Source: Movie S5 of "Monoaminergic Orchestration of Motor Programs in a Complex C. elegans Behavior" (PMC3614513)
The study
The authors ask what the neurotransmitter tyramine and its G-protein coupled receptor SER-2 do in the worm's escape response to gentle touch near the head, using mutants, drug assays, laser ablation, electrophysiology and optogenetics.

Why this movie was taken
It shows one ser-2 mutant (which of the two deletion alleles is not stated), as the counterpart to a wild-type movie. In these assays, young adults crawl freely on an agar plate with a thin bacterial lawn and are touched on the anterior with a fine eyebrow hair, probably the thin dark line in the first frame. Single panel, plain transmitted-light greyscale view; no fluorescent marker or colour code is described, and there are no labels. The background differs between the first and last frames, so the field of view may shift. Frame rate, duration and scale are not given; 253 frames, about 188 distinct, 640 by 480 pixels.

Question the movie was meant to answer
After an anterior touch, how do the direction of movement and the body posture of a ser-2 mutant change over time?

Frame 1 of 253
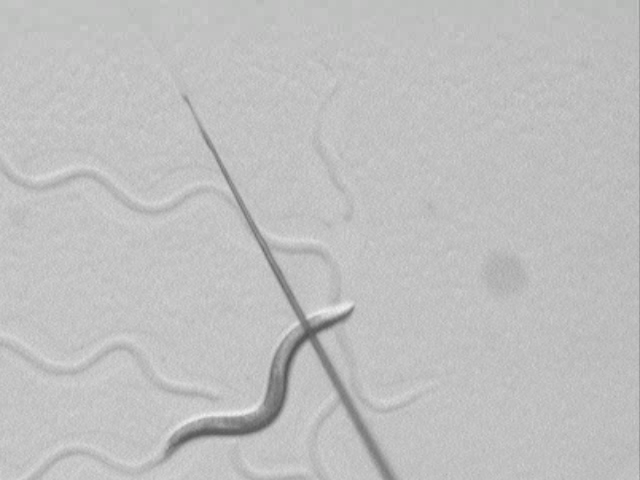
The system is an escape circuit running a crawling body. A worm crawls on its side by passing dorsoventral bends along its body wall muscle: cholinergic motor neurons contract one side while GABAergic D-type neurons relax the opposite side. From other work, gentle anterior touch opens MEC-4 channels in the ALM and AVM touch neurons, which shift command from the forward interneurons (AVB, PVC) to the backward ones (AVD, AVA). Tyramine released from the RIM neurons opens the LGC-55 chloride channel, halting head swings and supporting a long reversal. Wild-type animals usually then make a deep ventral omega turn, the head sliding along the body, and leave in a new direction. SER-2 is a slower, G-protein coupled tyramine receptor, so this mutant tests which steps need it.

Here the worm holds a crawling posture, with shallow alternating bends and no tight coil. Its narrow rear end meets a groove in the lawn that looks like its own track, so the paler leading end is probably the head and the animal was probably moving forward. The hair crosses just behind that end, where ALM and AVM sense touch, but one frame cannot show whether it is pressing or whether a reversal has begun.

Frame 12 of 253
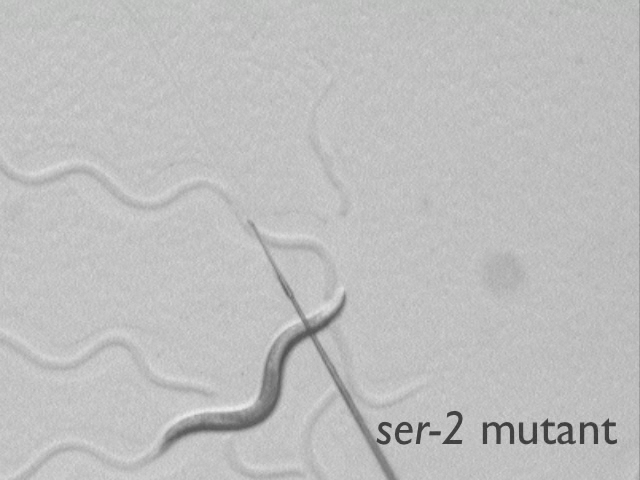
The touch is probably being delivered now, but the circuit has not yet produced a reversal. The hair is drawn lengthwise across the anterior body, its tip coming back toward the worm while its shaft still crosses behind the head. A stroke there would strain the ALM and AVM processes and open their MEC-4 channels, though the frames cannot prove contact.

Against the old tracks, the tail, trunk bends and neck hold their places apart from a small shift of the whole field, so the worm is not travelling either way. Only the head moves, curving from nearly straight to bent toward one side. Neck muscles are probably flexing while the trunk pauses, in an ordinary exploratory swing or a flinch, but drag from the hair could also bend the head passively. One bend this early does not tell us whether tyramine is failing to suppress head movement. That step depends on LGC-55, which should be intact in this mutant.

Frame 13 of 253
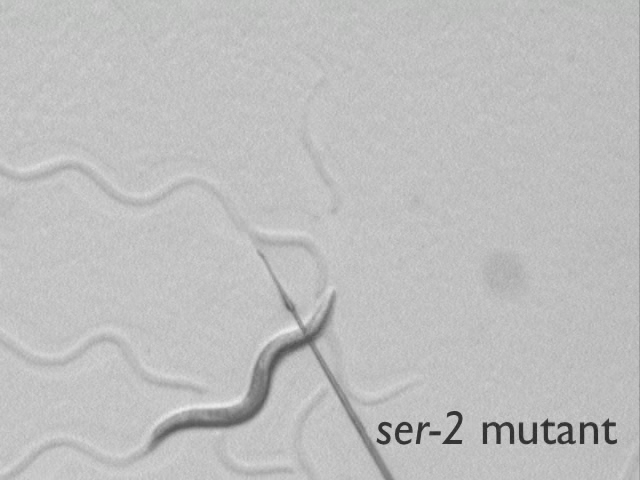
The touch is now being drawn across the neck, and the body has still not clearly switched into reverse. The hair slides back along its own length by more than the lawn shifts, so its shaft is moving where it crosses just behind the head. The stretch of neck under it is carried sideways by about half a body width, in the direction the hair is being pulled, and the sharpest bend now sits at that crossing with the head in front straighter than before. The hair is therefore most probably pushing on the cuticle, which would strain the underlying ALM and AVM processes. Some neck muscle contraction could still add to the kink.

Measured against the old tracks, the trunk bends farther back keep almost the same places and the tail shifts back only very slightly, too little to count as a reversal. Touch neurons may already be exciting AVD and AVA, but no backward-travelling body movement shows it yet. Because much of the head's bending may be passive, this frame says nothing firm about head suppression or about SER-2.

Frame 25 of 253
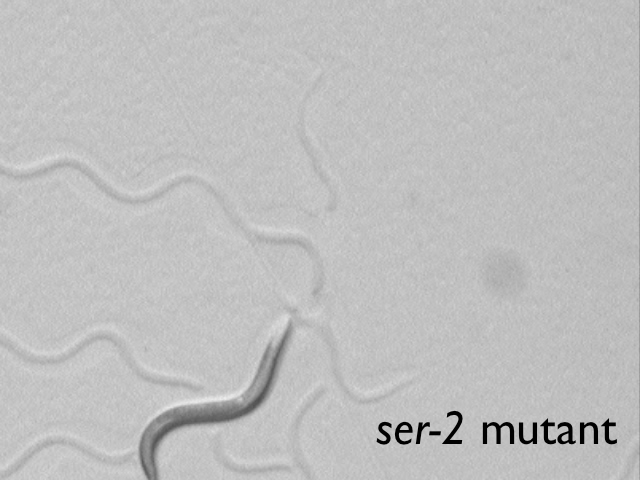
The backward command has now won: the worm is reversing, which shows that touch sensing and the switch to backward interneurons still work without SER-2. As the hair withdraws and leaves, the head pulls back from the touch site and the tail pushes out beyond its old position, slowly at first and then much further by this frame. The mid-body bend stays nearly fixed on the lawn while the body slides through it, so along the worm it travels toward the head. That fits AVA and AVD driving A-type motor neurons, with a new bend arising at the tail, which curves away from the groove rather than retracing it.

The neck kink disappears once the hair lifts, supporting a partly passive origin. The head now trails almost straight, consistent with tyramine acting through LGC-55 to quiet head swings, although this stretch is too short to establish suppression. Retreat from the touched end strengthens its identification as the head. No omega turn has begun.

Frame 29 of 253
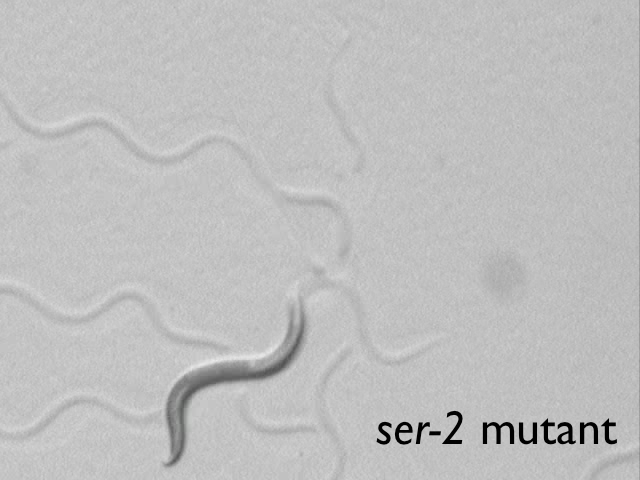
The worm is still reversing, and its undulation runs from tail to head without SER-2. Once the recentred field is matched to the old tracks, the anterior and posterior trunk bends keep nearly the same places on the lawn. A pale mid-body landmark has slid rearward through them, and the head has withdrawn from the groove junction, so the bends are again moving headward along the body, as expected if AVA and AVD keep driving the A-type motor neurons. The tail, now in view, hooks opposite to the bend ahead of it and may be starting the next one, though its earlier position was out of sight.

The head no longer trails straight but curves gently off its former line. The curve continues the neck bend in the same direction, so it is probably the backward wave arriving rather than a failure of LGC-55-mediated suppression, though a small swing remains possible. No omega turn has begun, so SER-2's role is still untested here.

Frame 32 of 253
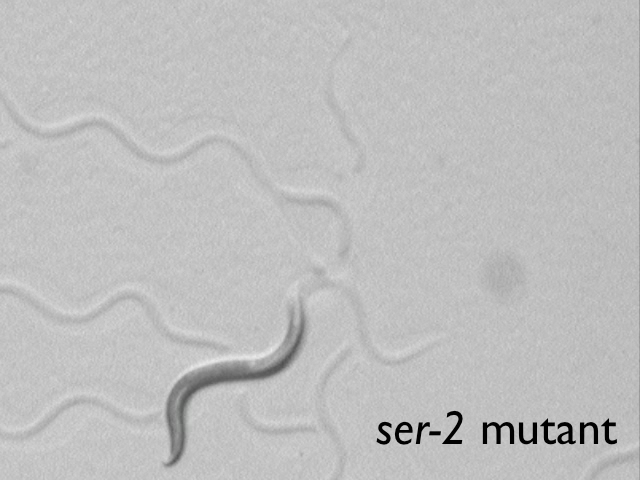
The worm's behaviour is not sampled over this interval, because the movie holds the same picture of the animal. The head, both trunk bends and the hooked tail keep the same places against the old tracks, and the pale mid-body landmark does not slide any further through the bends. The lawn is unchanged too, as happens at regular intervals in this movie, where each picture is held for four frames.

The stillness therefore says nothing about the balance between AVA/AVD and AVB/PVC, and should not be read as a pause, as the end of the reversal or as an effect of losing SER-2. Likewise, the motionless head adds no evidence for LGC-55-mediated suppression. The worm has not resumed forward movement or begun an omega turn, so the SER-2-dependent step remains untested.

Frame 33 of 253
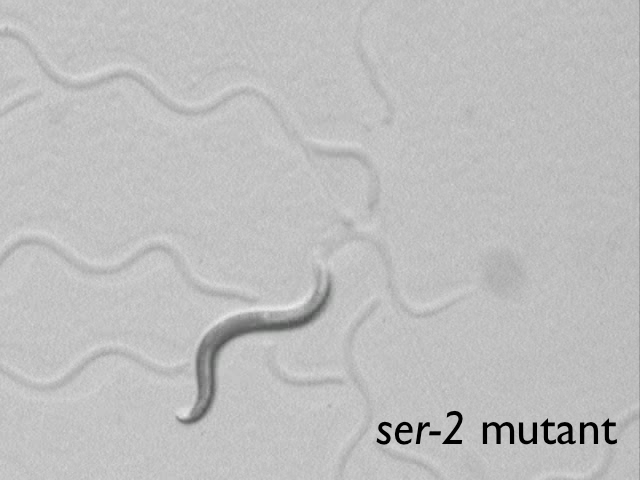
The worm is still reversing, with the backward motor program driving its body wave without SER-2. Matched to the old tracks, the two trunk bends hold nearly the same places on the lawn while the pale mid-body landmark slides rearward between them. The head withdraws and the tail advances by similar distances, about 8% of body length. The tail's hook deepens as it pushes past its former position, so posterior muscle on one side is probably shortening under A-type motor neuron drive while D-type neurons relax the other side, starting the next headward wave.

This matching of head and tail means little of the movement is lost to slip.

The head trails close to the path of the neck without an obvious independent swing, as expected if RIM tyramine still acts through LGC-55, though the sample is short. The anterior bend has not deepened toward an omega turn, so the SER-2-dependent step remains untested.

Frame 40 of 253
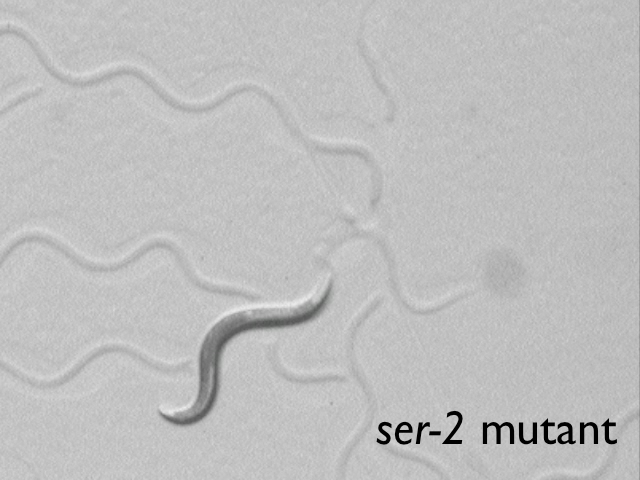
The worm is still backing away, and the hook at its tail has become a full travelling body bend, bearing out the earlier guess that it was the start of the next wave. The bend stays nearly where the hook lay on the lawn while the tail tip slides out beyond it. The pale mid-body landmark moves rearward as the two trunk bends hold their places, so all three bends are passing headward along the body. A-type motor neurons under AVA/AVD drive are probably recruiting successive muscle segments, with D-type neurons relaxing the opposite side, none of which visibly fails without SER-2.

The head withdraws into the anterior bend with no obvious side-to-side swing, consistent with LGC-55-mediated quieting. That bend has not tightened, so no omega turn has begun.

The displacement arrives in one step between repeated pictures, so it does not show a lurch followed by a pause.

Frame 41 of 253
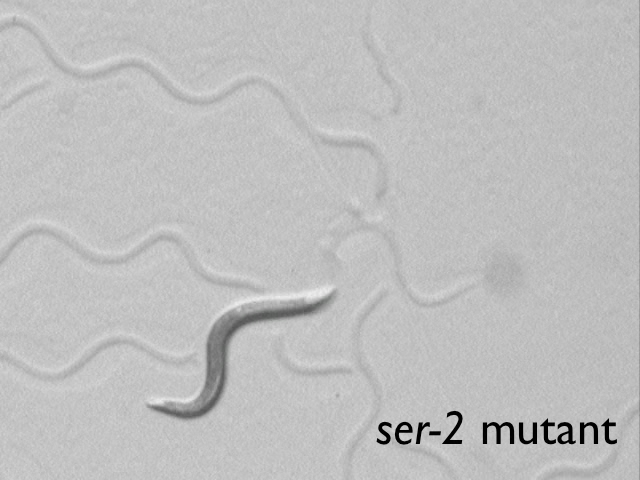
The worm is still reversing, and the half-wave that had reached the front is now running off its nose. Backward bends therefore pass from the trunk right through the head without SER-2. Matched to the old tracks, the middle and rear bends hold their places on the lawn while the pale landmark slides rearward and the tail tip pushes out by a similar distance. The tail, hooked before, now extends almost straight behind the rear bend, probably as A-type motor neurons shift contraction to new segments.

The head, curved before, comes back nearly in line with the neck by withdrawing close to the path it already occupied. That supports the earlier reading of its curve as the arriving wave rather than a swing, and remains consistent with LGC-55 quieting the head. Only this head curve fades. The next bend behind it, on the opposite side, is undiminished, and nothing folds toward the trunk, so no omega turn has begun. The step is about 8% of body length, like the steps before it, so backing has not suddenly accelerated.

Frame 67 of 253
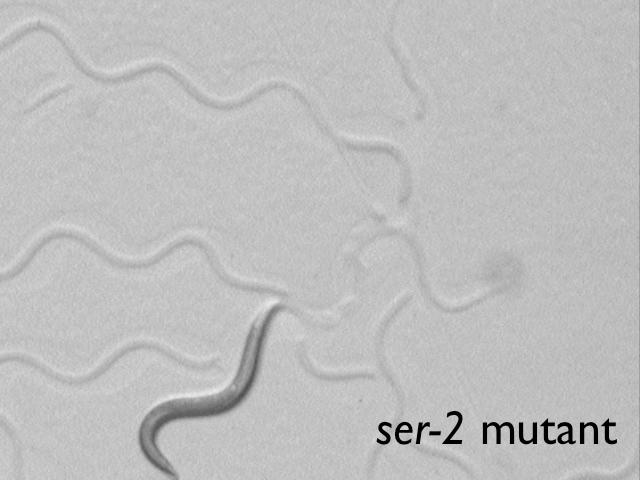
The mutant sustains its reversal and adds another backward half-wave, so AVA/AVD drive to the A-type motor neurons still outlasts the touch without SER-2. The almost straight tail first curves opposite to the bend ahead of it, then deepens into a new trunk bend as the rear pushes onward. D-type neurons are probably relaxing the opposite muscle as A-type neurons shorten the inner side. Relative to the old tracks, the older bends shift only slightly headward while the body backs through them, so slip is small.

The trunk bend behind the neck now reaches the head. The head withdraws steadily along a faint fresh groove, curves to one side as that bend arrives, then straightens as it passes off the nose. No repeated swings interrupt this, still consistent with LGC-55 quieting.

The deepest bend is at the tail, as expected for a reversal, whereas an omega turn would coil the head ventrally. No such turn has begun.

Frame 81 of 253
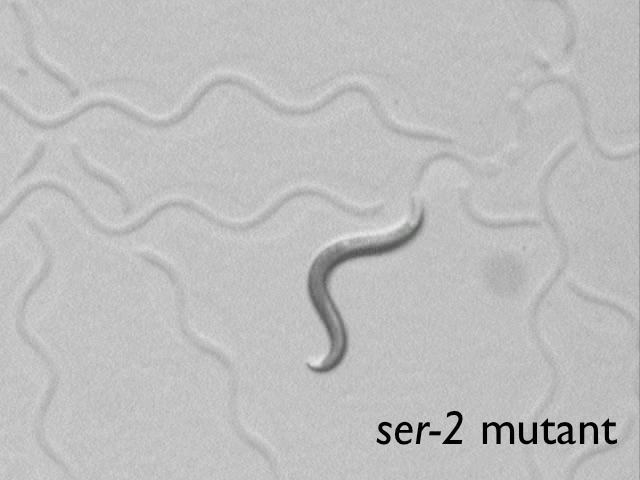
The mutant keeps reversing and generates the next half-wave at its tail, so the backward rhythm is still alternating between the two muscle sides without SER-2. The tail straightens, then hooks opposite to the deep bend ahead of it. Matched to the old tracks, that deep bend barely moves on the lawn as the rear slides through it, and the pale mid-body landmark passes rearward out of the anterior bend. Each bend therefore moves headward along the body, probably as A-type neurons excite successive segments and D-type neurons relax the opposite side.

The older anterior bend has now reached the neck and curves the head. The head withdraws down its own groove, leaving a short empty stretch ahead of the nose. Its curve is therefore probably the passing wave rather than a swing, consistent with sustained LGC-55 quieting.

The reversal is now long, and in wild-type animals long reversals usually end in an omega turn. Here the head is not yet folding toward the trunk, so that step remains untested.

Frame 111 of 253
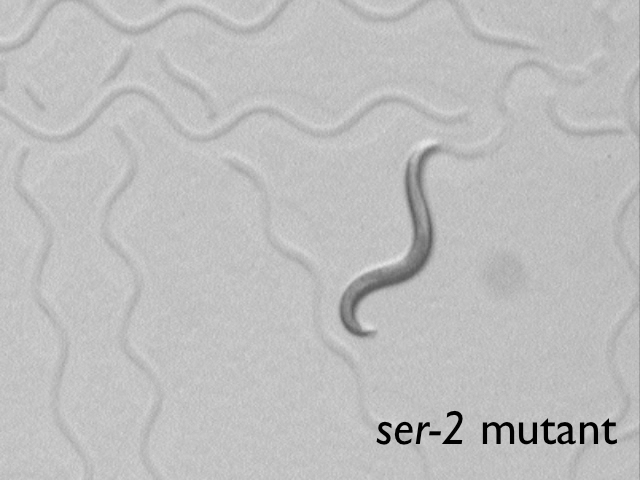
The mutant is still reversing. The half-wave that began as a hook at its tail has become a full mid-body bend, and the next one has formed behind it on the opposite side. Against the old tracks, that bend stays almost fixed while the tail straightens past it, then curls the other way into a deep hook. Both muscle sides can therefore still shorten in turn, so A-type excitation and D-type relaxation probably remain well matched during backing without SER-2.

The previous deep trunk bend has now reached the neck and head, barely moving on the lawn as the body slid through it. The head backs along the path the body laid down, exposing a smooth, curved groove ahead of the nose. A groove without side marks argues against repeated head swings and supports continued LGC-55 quieting.

Backing does not slow toward the end of this stretch, so AVA/AVD probably still dominate. The sharp curl is at the tail, not a head-led omega turn.

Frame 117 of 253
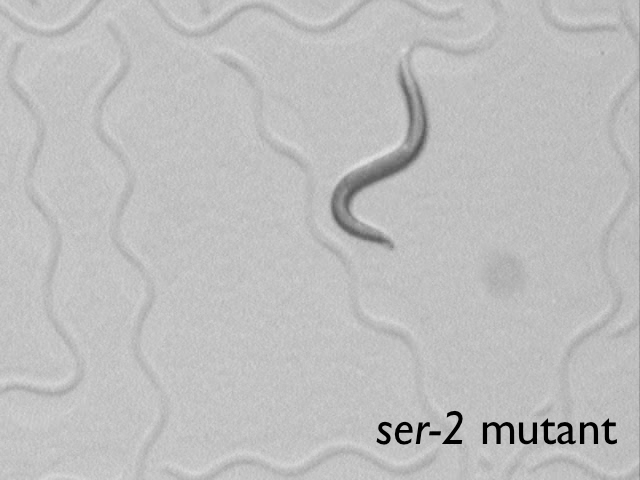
The mutant is still reversing, with the backward wave now running off its nose while the tail releases its curl. Relative to the old tracks, the two trunk bends keep nearly the same places as the tail tip pushes out past its former position and the head withdraws by a similar distance. Little of this movement is therefore lost to slip, and AVA/AVD drive to the A-type motor neurons probably still dominates.

The deep tail hook opens into a wider bend with a straighter tail behind it. Its very tip now tilts slightly the other way, perhaps the first sign of the next half-wave, as would occur if excitation passes to the opposite muscle and D-type neurons relax the side that had been shortened.

The head loses its bend by backing around the corner of its own groove and now lies nearly in line with the neck, so it follows the path without an obvious swing, still consistent with LGC-55 quieting. There is no head-led fold yet, so the omega turn remains untested.

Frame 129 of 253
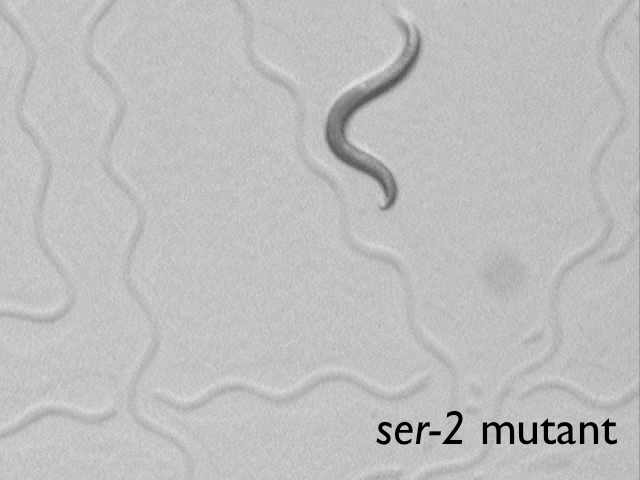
The mutant is still reversing, and the slight tilt seen at its tail tip has become a clear hook opposite to the mid-body bend, confirming that tilt as the start of the next half-wave. The posterior muscles have therefore switched sides again without SER-2, probably as A-type neurons excite the new side and D-type neurons relax the old one.

Against the old tracks, the anterior and mid-body bends hold their places. The tail pushes out and the head withdraws by similar distances, while the pale landmark slides rearward toward the mid-body bend. Slip is thus small and backing continues without obvious slowing, so AVA/AVD probably still dominate.

The anterior bend has now reached the neck and curves the head, which had been nearly straight. The head stays close to the path the neck had occupied, so this is probably the arriving wave rather than a swing, consistent with LGC-55 quieting. The head is not folding toward the trunk, so no omega turn has begun.

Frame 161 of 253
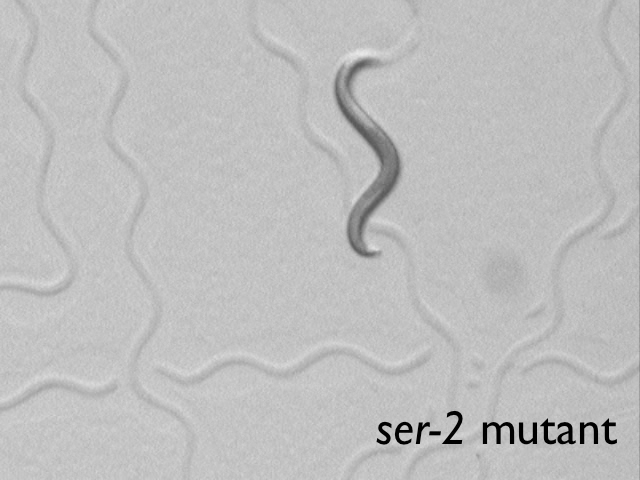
The mutant is still reversing and has completed another half-wave, so AVA/AVD probably still dominate and the rhythm keeps alternating sides without SER-2. Against the old tracks, the bend that was a tail hook stays fixed while the rear slides through it, making it the mid-body bend. Behind it the tail first straightens, then curls the opposite way into a new deep bend, probably as A-type excitation and D-type relaxation exchange sides. The tail cuts across an old groove instead of following it, so the body's own wave, not the track, sets its path.

The former mid-body bend has reached the neck with only slight headward slip. The head first straightens as the previous bend runs off the nose, then curves the other way as this one arrives. The fresh groove continues from the nose without side marks, so LGC-55 quieting remains plausible. This neck curve follows the existing path and does not close toward the trunk, so no omega turn has begun despite the long reversal.

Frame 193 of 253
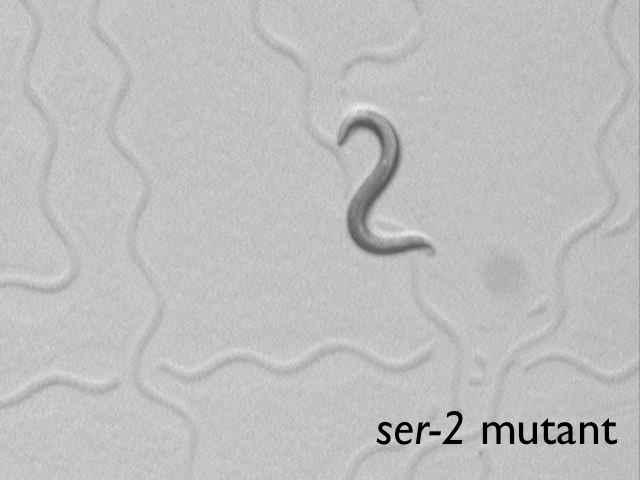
The mutant is ending its reversal and starting a head-led turn, so losing SER-2 does not abolish the switch from backing to turning. At first the rear pushes out of its curl and the head withdraws along its groove and straightens. Then the tail tip and pale mid-body landmark almost stop against the old tracks, while the head keeps bending until it hooks back toward the trunk.

The deepening bend is the half-wave that began as a tail hook and has run headward to the front quarter of the body, now joined by a curl of the head on the same side. The nose also swings off its former path with little backing. Head and neck muscles are therefore probably being driven actively as AVA/AVD drive fades and LGC-55 quieting lifts. This fits other work describing turns as a head-curvature pulse added to the body wave [PMC5030097].

The nose has not reached the trunk. The SER-2-dependent question is now testable: can one side shorten enough to close the omega? From other work, tyramine acting through SER-2 inhibits the GABAergic RME neurons of the head [PMC6062986] and the VD neurons of the body [PMC8932558], which should favour a deep ventral bend. The ventral side cannot be identified here.

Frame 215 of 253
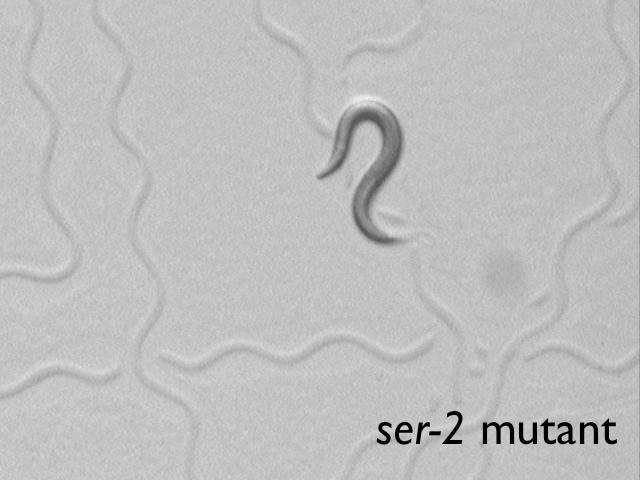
The mutant has switched to forward crawling before closing an omega turn. The head advances slowly at first, then faster, while the tail withdraws and leaves its resting groove empty. The anterior bend stays nearly fixed on the lawn as the body feeds through it, so it passes backward along the body, as expected if AVB/PVC now drive the B-type motor neurons.

The front folds into an open U, with the neck roughly parallel to the trunk, but the nose never touches or slides along the body. At its closest it still lies nearly a body width from the trunk. It then curves outward, away from the trunk, after crossing an older groove in the lawn. Head muscles have therefore switched sides, consistent with LGC-55 quieting having lifted.

The worm still changes direction, but with an open turn. Without SER-2, the RME neurons of the head and the VD neurons of the body probably keep releasing GABA and limit the contraction, as suggested by other work [PMC6062986, PMC8932558]. One animal cannot prove this, since some wild-type turns also stay open and the ventral side is not identifiable here.

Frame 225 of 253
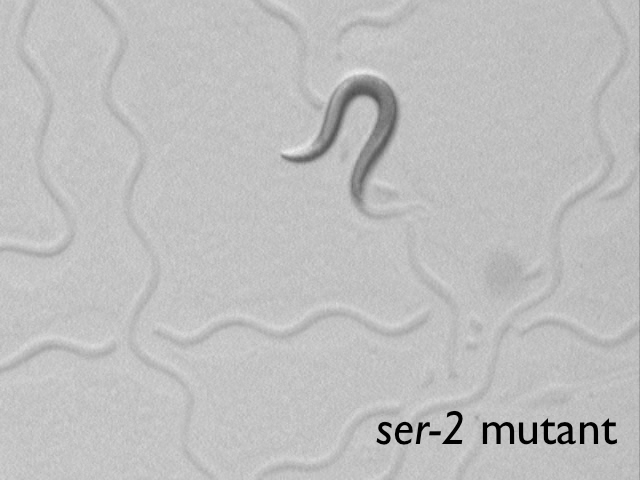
The mutant is now crawling forward, and its unfinished turn has relaxed into an ordinary forward wave, confirming that the omega never closes. Matched to the old tracks, the deep U stays nearly fixed while the body feeds through it, so the bend moves backward along the worm toward mid-body. The tail slides through the posterior bend and leaves a curved groove as that wave runs off its end. AVB/PVC are therefore probably driving the B-type motor neurons, with little slip.

The head advances further from the trunk, and its outward curve deepens, beginning the next half-wave. Head and neck muscles have thus fully switched sides, instead of holding the contraction that would bring the nose along the body.

Alternation resuming this early fits persistent GABA release, from RME onto head muscle and VD onto ventral body muscle, limiting the turn without SER-2. A weaker turning command from neurons such as SMD or RIV could look the same, and posture alone cannot separate them.

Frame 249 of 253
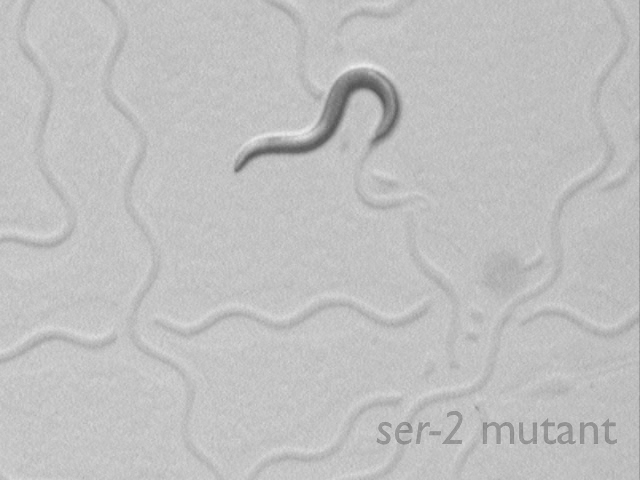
The mutant is now in steady forward crawling, and its escape ends with an open turn instead of a closed omega. Matched to the old tracks, the deep U stays almost fixed while the body feeds through it, so the bend now occupies the rear half of the worm. The tail slides up into it and leaves a curved groove along the body's path. AVB/PVC therefore probably keep the B-type motor neurons active, with little slip.

The head's outward curve becomes the next body bend. The head then straightens and finally dips the opposite way, contracting again on the side that shortened in the failed turn, but only shallowly so far. Those muscles can thus still take part in ordinary alternation.

The movie shows that touch, a long reversal and a change of heading survive without SER-2, while omega closure fails in this trial. In other work, ser-2 mutants closed their turn in 55% of trials against 84% in wild type [PMC6062986], so SER-2 raises the chance of closure rather than being indispensable. Unrelieved GABA release from RME and VD neurons would explain the failure, but one animal cannot establish it.

